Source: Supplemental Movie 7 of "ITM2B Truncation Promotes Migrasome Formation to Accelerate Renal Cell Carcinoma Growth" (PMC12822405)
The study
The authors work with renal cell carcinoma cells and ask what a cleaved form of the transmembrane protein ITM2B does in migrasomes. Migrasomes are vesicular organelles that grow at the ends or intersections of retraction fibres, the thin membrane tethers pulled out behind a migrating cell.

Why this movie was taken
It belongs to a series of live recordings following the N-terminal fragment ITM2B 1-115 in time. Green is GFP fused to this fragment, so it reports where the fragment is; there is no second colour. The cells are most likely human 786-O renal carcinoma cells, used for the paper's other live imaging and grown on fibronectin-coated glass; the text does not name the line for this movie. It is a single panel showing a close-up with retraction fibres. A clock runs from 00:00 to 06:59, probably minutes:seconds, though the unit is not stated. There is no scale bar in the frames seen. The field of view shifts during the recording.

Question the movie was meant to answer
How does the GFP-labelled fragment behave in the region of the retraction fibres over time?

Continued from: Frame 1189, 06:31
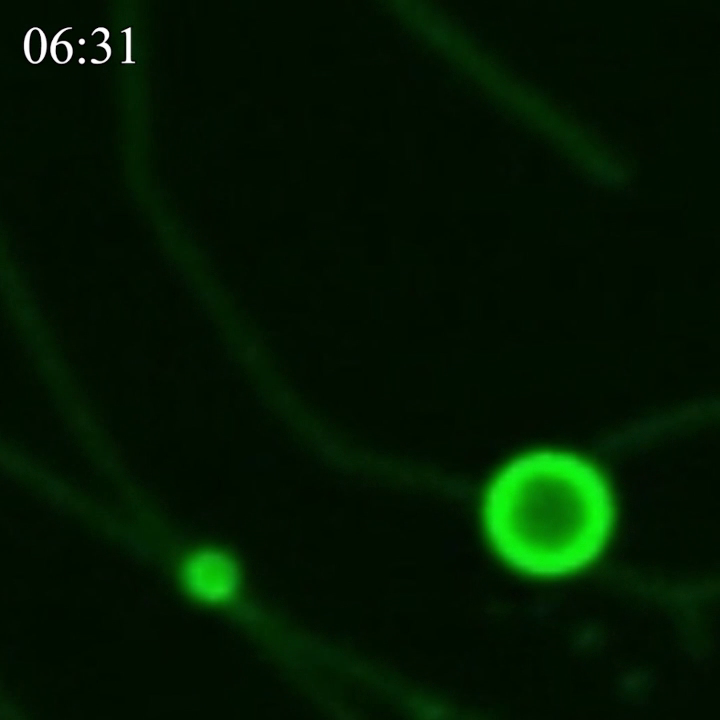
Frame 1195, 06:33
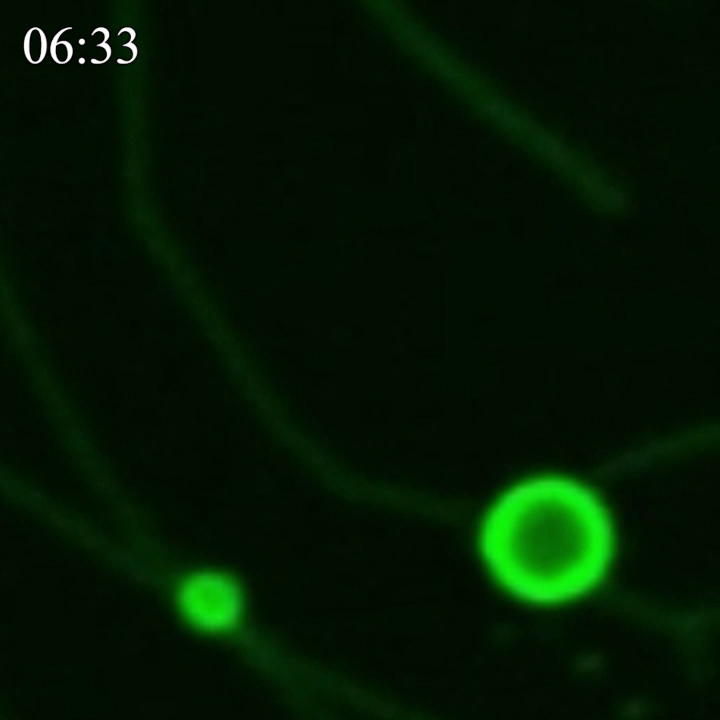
The younger swelling, where the two fibres converge, keeps growing in place and gaining fragment, while the fork vesicle nearly holds its size. The younger body widens by about 14%, mostly after 06:32, and brightens. The fork vesicle widens by only about 1%, within frame-to-frame variation. The spacing between the two bodies is unchanged, so both stay fixed to the fibre network as the field drifts.

Brightening during expansion means that fragment is still being added, so water entry alone would not explain it. No carrier arrives, which again fits membrane and fragment gathering from the joined fibres, though a vesicle shifting in focus could contribute. A small sphere widens more than a large one for the same added membrane, but here the younger body also appears to gain more surface outright. A trigger common to both sites remains possible, with local supply or tension setting how fast each responds. A slightly dimmer centre in the younger body at 06:33 hints at a lumen, but it is too faint to establish the fork vesicle's hollow architecture there.

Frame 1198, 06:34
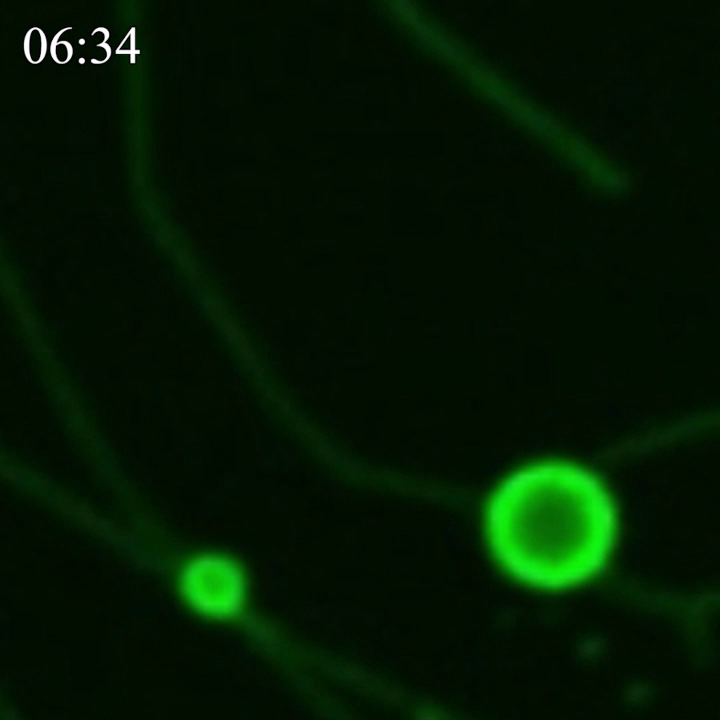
The younger swelling at the fibre convergence now begins to look hollow, so it probably shares the fork vesicle's architecture: fragment held in a bounding membrane around a lumen. Its rim outshines its centre more clearly at 06:34 than at 06:33, which strengthens the hint in my last note. It also widens by about 5% in this second, in line with its recent pace, so the lumen appears while the body is still growing. The fibres look slightly crisper, so better focus could also be helping to reveal it.

The fork vesicle holds its size, and the spacing between the two bodies is unchanged, so both remain fixed to the fibre network as the field drifts. One second without change cannot show that the fork vesicle has finished growing.

Drift also brings a brighter patch into view farther along the joined fibres, near the spot flagged at the start. That spot reappears at the same place whenever drift uncovers it, so it is probably a standing feature of the fibre and not new growth.

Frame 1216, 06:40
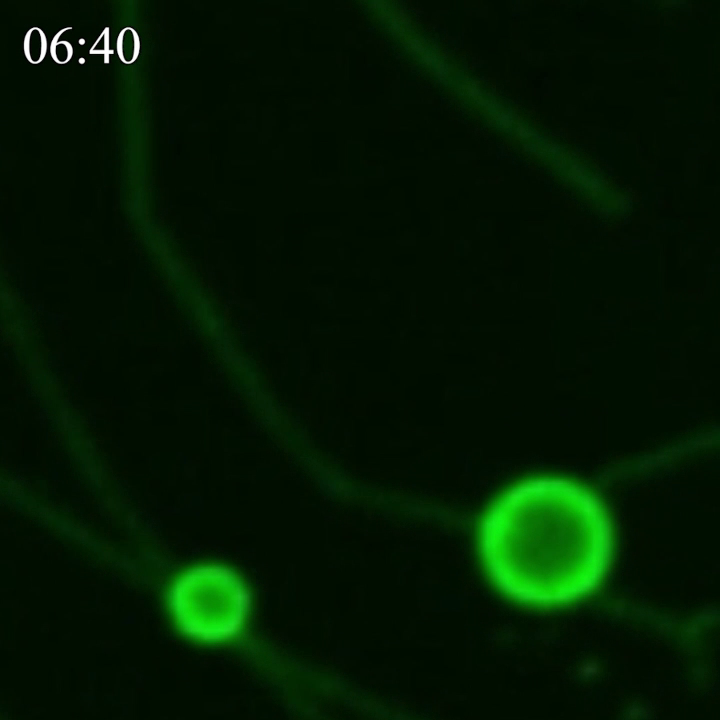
The younger swelling, where the two fibres converge, has become a hollow, rim-labelled vesicle that is still growing and now has the migrasome-like architecture of its neighbour. Its apparent diameter rises by about a quarter in 6 s, fairly steadily, and the dark centre persists and widens, so the lumen I called tentative now looks real. If it is near-spherical, its surface has grown by more than half and its volume has about doubled. The fragment-rich rim stays bright, so membrane and fragment are probably still being drawn from the fibres as fluid enters; no carrier arrives.

The fork vesicle widens by only about 3%. In added surface area, the younger body gains roughly twice as much, so the two sites are not fed equally. The fork vesicle is probably slowing, perhaps from rising tension or local membrane shortage. Their spacing is unchanged, so both remain anchored.

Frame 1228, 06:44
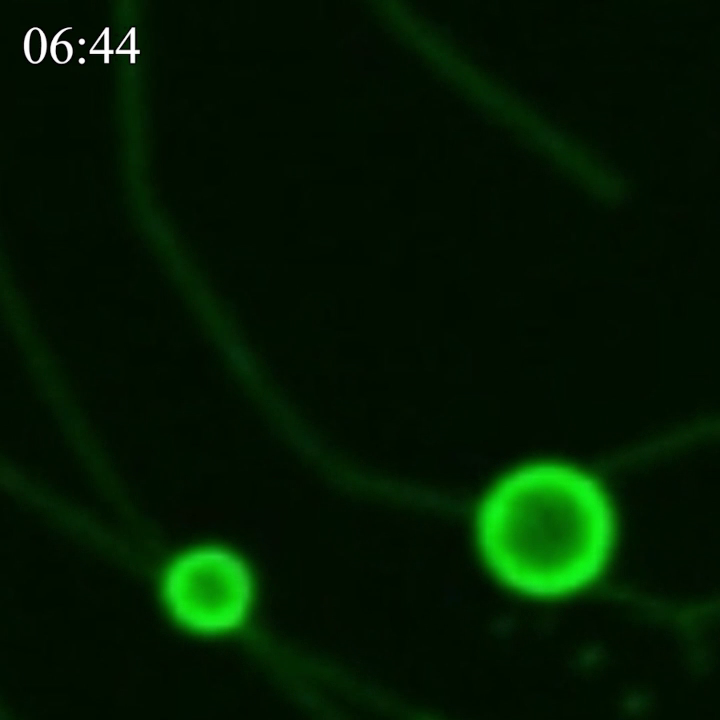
The younger vesicle, where the two fibres converge, keeps growing at nearly its earlier pace, while the fork vesicle adds only a little. The younger one widens by about 11% in 4 s, and its dark lumen widens with it. Its fractional rate is lower than before, but in added surface per second it has slowed by only about a tenth, since each further step in diameter takes more membrane as a sphere enlarges. The fork vesicle widens by about 2%, continuing the slow rise of the preceding seconds, so it has not yet stopped. Both remain anchored at the same spacing.

The fragment-rich rims look fairly even: brief brighter spots near the fork vesicle's fibre attachments do not persist. If fragment enters through those necks, it probably spreads quickly around the membrane, though rim saturation could hide weaker patches. No carrier arrives, and the connected fibres remain in place without clear shortening, so the membrane source is still inferred. Pooled slack, thinning fibres or supply from outside the field are all possible.

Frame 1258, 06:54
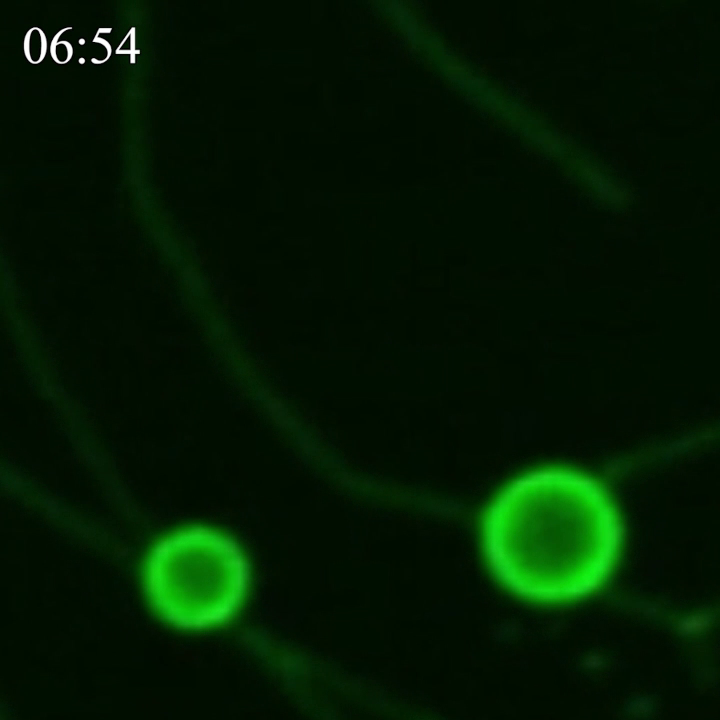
The younger vesicle keeps swelling and is also being drawn along its fibres, so its attachment allows it to slide. Its diameter rises by about 18% in 10 s; if it is near-spherical, its surface has grown by over a third. In added surface per second it has slowed moderately, by about 15%. Its fragment signal rises by about a fifth, so fragment-bearing membrane is still being added, although the rim dims slightly and the gain flattens after about 06:51.

From about 06:46, and mostly after 06:49, it shifts by about a quarter of its own diameter, away from the fork vesicle and toward the point where its two fibres meet. That point is now covered and the fibres enter separately. Even the trailing edge retreats, so one-sided growth is not enough; fibre tension or easier spreading over the junction may be pulling it. Firm anchoring now holds only for the fork vesicle, which widens until about 06:46 and then shows no further clear growth, the first convincing plateau.

Faint fragment-rich spots strengthen in the last few seconds on the joined fibres and at the short side branch. They could be new gathering sites, but are too weak to call.

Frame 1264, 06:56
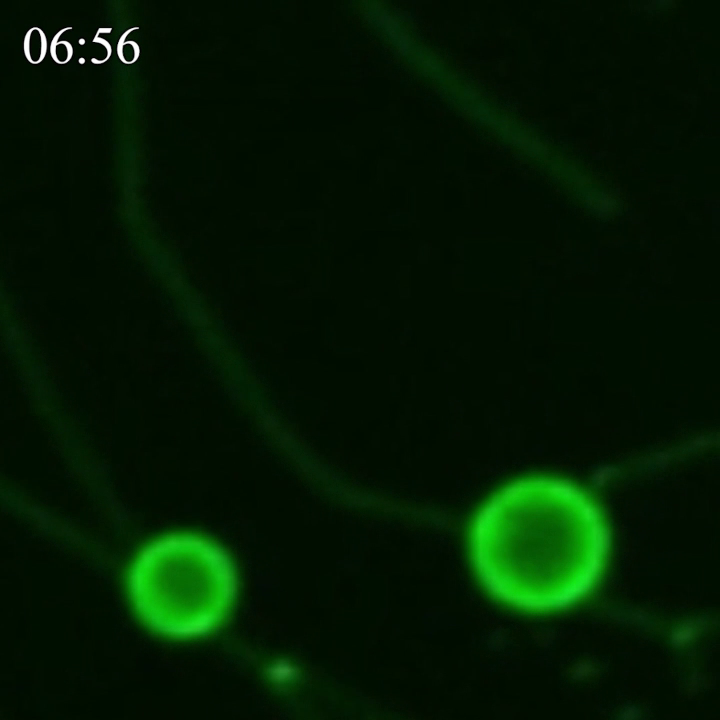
A third fragment-rich site now condenses on the joined fibres, just beyond the younger vesicle and where the pair appears to separate again. A diffuse patch at 06:54 becomes a compact spot by 06:55 and is clearly brighter at 06:56, keeping nearly the same place in the fibre network. This turns the weak strengthening in my last note into a convincing gathering site, and again favours fibre junctions. The adjoining fibre looks dimmer as the spot sharpens, so fragment-bearing membrane may be drawn in from it, though a small change in focus could contribute. No carrier is seen arriving, and the spot shows no lumen yet.

The younger vesicle widens by about 4%, in line with its recent rate, so the new site is not visibly starving it of membrane. Its slide has paused: its distance from the fork vesicle barely changes. The fork vesicle stays at its plateau, and the side-branch spot shows no clear gain.

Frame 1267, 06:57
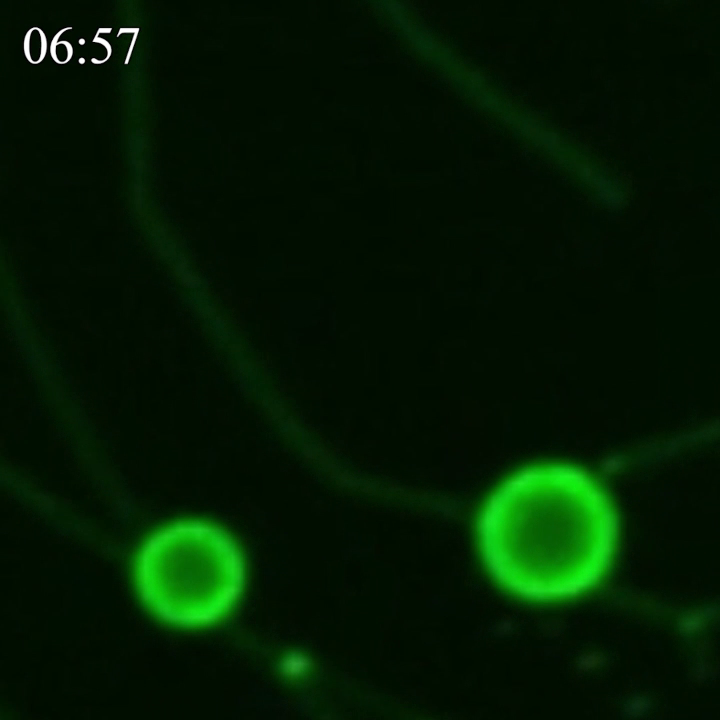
The third site, on the joined fibres just beyond the younger vesicle, keeps concentrating fragment and is rounding up. In about 1 s, its irregular spot becomes a rounder, brighter knot, while the two vesicles and the side-branch spot show no matching gain, so a field-wide shift in focus is a poor explanation. The younger swelling also passed through a solid-looking knot before a lumen appeared, so this could be the same early stage, but no hollow is visible yet. No carrier arrives, which again favours gathering from the adjoining fibres.

After allowing for the shared drift, the knot's centre moves slightly along the fibre, away from the younger vesicle. It may be sliding toward the place where the pair separates, or filling more on its far side; the shift is small.

Both vesicles hold their size and spacing. For the younger one, 1 s is too short to tell a pause from slow growth; for the fork vesicle, this fits its plateau.

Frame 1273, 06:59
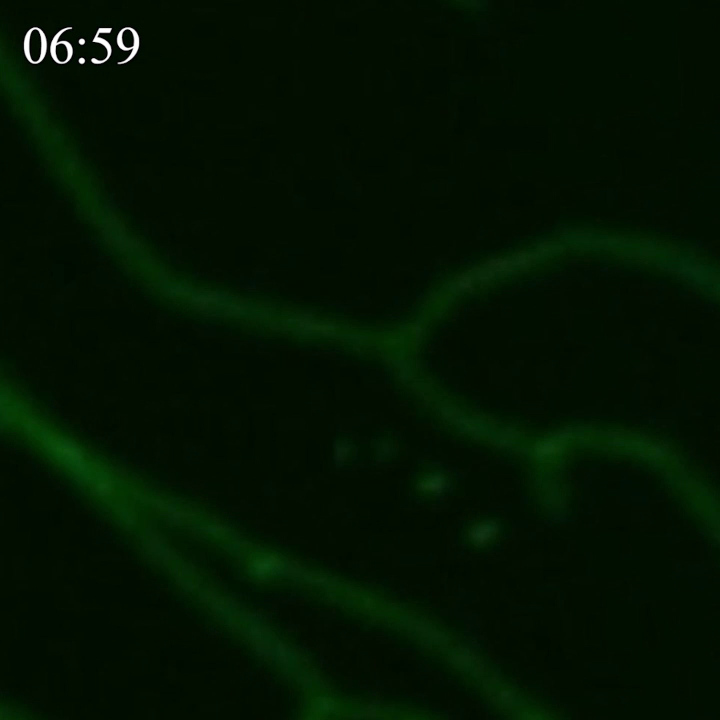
The third site keeps concentrating fragment through 06:58, gaining about a fifth more signal in a second, and slides a little farther along the fibre, away from the younger vesicle, while both vesicles hold their size. By 06:59 all three bodies are absent. The fork is bare, the joined fibres are smooth, and the fibres carry about as much fragment as they did before the swellings formed.

I doubt this is biology. The field jumps by about a third of its width at the same moment, far more than any earlier drift step. The bare fork, the spot on the pair and the off-fibre puncta match the network as it was before any vesicle grew. The recording has probably been joined to vesicle-free footage of the same place; its exact time cannot be told, because the local structure looks the same throughout the first five minutes. Simultaneous rupture or reabsorption within about 1 s is possible but should leave remnants; a focus jump should leave haze around such bright vesicles. This frame therefore cannot show the vesicles' fate.

It does expose the network: mapped onto it, the first vesicle sat at the Y-junction and the third site lay close to where the pair separates. This supports junctions as favoured sites where the membrane-held fragment gathers into migrasome-like vesicles.

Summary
Retraction fibres are membrane tubes left behind migrating cells. In other cells, migrasomes swell from them as membrane proteins gather locally. Here the ITM2B 1-115 fragment first lines the fibres almost evenly (00:00). From about 00:15 a small fragment-rich carrier slides back and forth along the long fibre, then parks short of the fork (03:45–05:19) without growing and finally moves onto it. A large fragment-rich body appears at the fork for about 2 s (05:14), and from 05:31 the fork swells and relaxes repeatedly. From about 05:54 a round vesicle grows there, with the fragment in its rim around a dimmer lumen, and reaches a plateau from about 06:46. A second body appears where two fibres converge (06:26), turns hollow by 06:40, grows until about 06:57 and slides toward the junction. A third spot condenses farther along that pair (06:54–06:58). Membrane and fragment probably flow in from the fibres while fluid fills the lumen; GFP alone cannot show this. The 06:59 frame shows the network without vesicles after a jump of the field, so the vesicles' fate is unknown.

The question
The fragment changes from a spread lining (00:00), through a mobile carrier (04:22 shows it parked), to strong concentration in the rims of vesicles attached to fibres (06:22, 06:40). Two hollow vesicles and one solid spot form at or near fibre meeting points, as expected of migrasomes. The movie answers the descriptive question fairly clearly up to 06:58, but only partly overall. It has no migrasome marker, no GFP-only or full-length ITM2B control, and few events. It therefore cannot prove that these vesicles are migrasomes or that the fragment drives their growth. The 06:59 frame should not be read as vesicle loss.

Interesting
1. The two separate fibres of the converging pair lose about a quarter or more of their signal by about 06:20, several seconds before a vesicle appears on them, and the branches beside the fork dim by about a third as its vesicle grows. The free-ended fibre brightens instead and off-fibre puncta keep their brightness, so bleaching or a simple focus shift is a poor explanation. Tubes may thin or give up membrane to the vesicles. Confidence is moderate for the dimming, low for the cause. A second membrane dye, z-stacks, and photobleaching a vesicle or its fibre would test this.

2. The fork bulges and relaxes before it grows for good, and three sites near junctions swell in turn within about a minute and a half. Raised membrane tension or hypotonic swelling makes reversible bulges in tens of seconds, mostly at three-way junctions (PMC11900186), and early swellings that do not recruit tetraspanin 4 shrink back (PMC9950420). A shared change in tension, osmotic balance or light stress could therefore trigger these. Confidence is low to moderate. Varying light dose and osmolarity while imaging tetraspanin 4 would help. The clock's unit is unstated and it runs on through the apparent cut, so growth rates need checking against acquisition times.

3. The younger vesicle slides toward its fibre junction while growing, by about a quarter of its diameter (mostly 06:49–06:54). Junction geometry or fibre tension may position vesicles before adhesion fixes them; bulges on pulled membrane tubes also move toward a junction (PMC11900186). The movement is fairly certain, the cause a guess. Imaging integrin and tetraspanin together, and cutting one fibre by laser, would separate these.

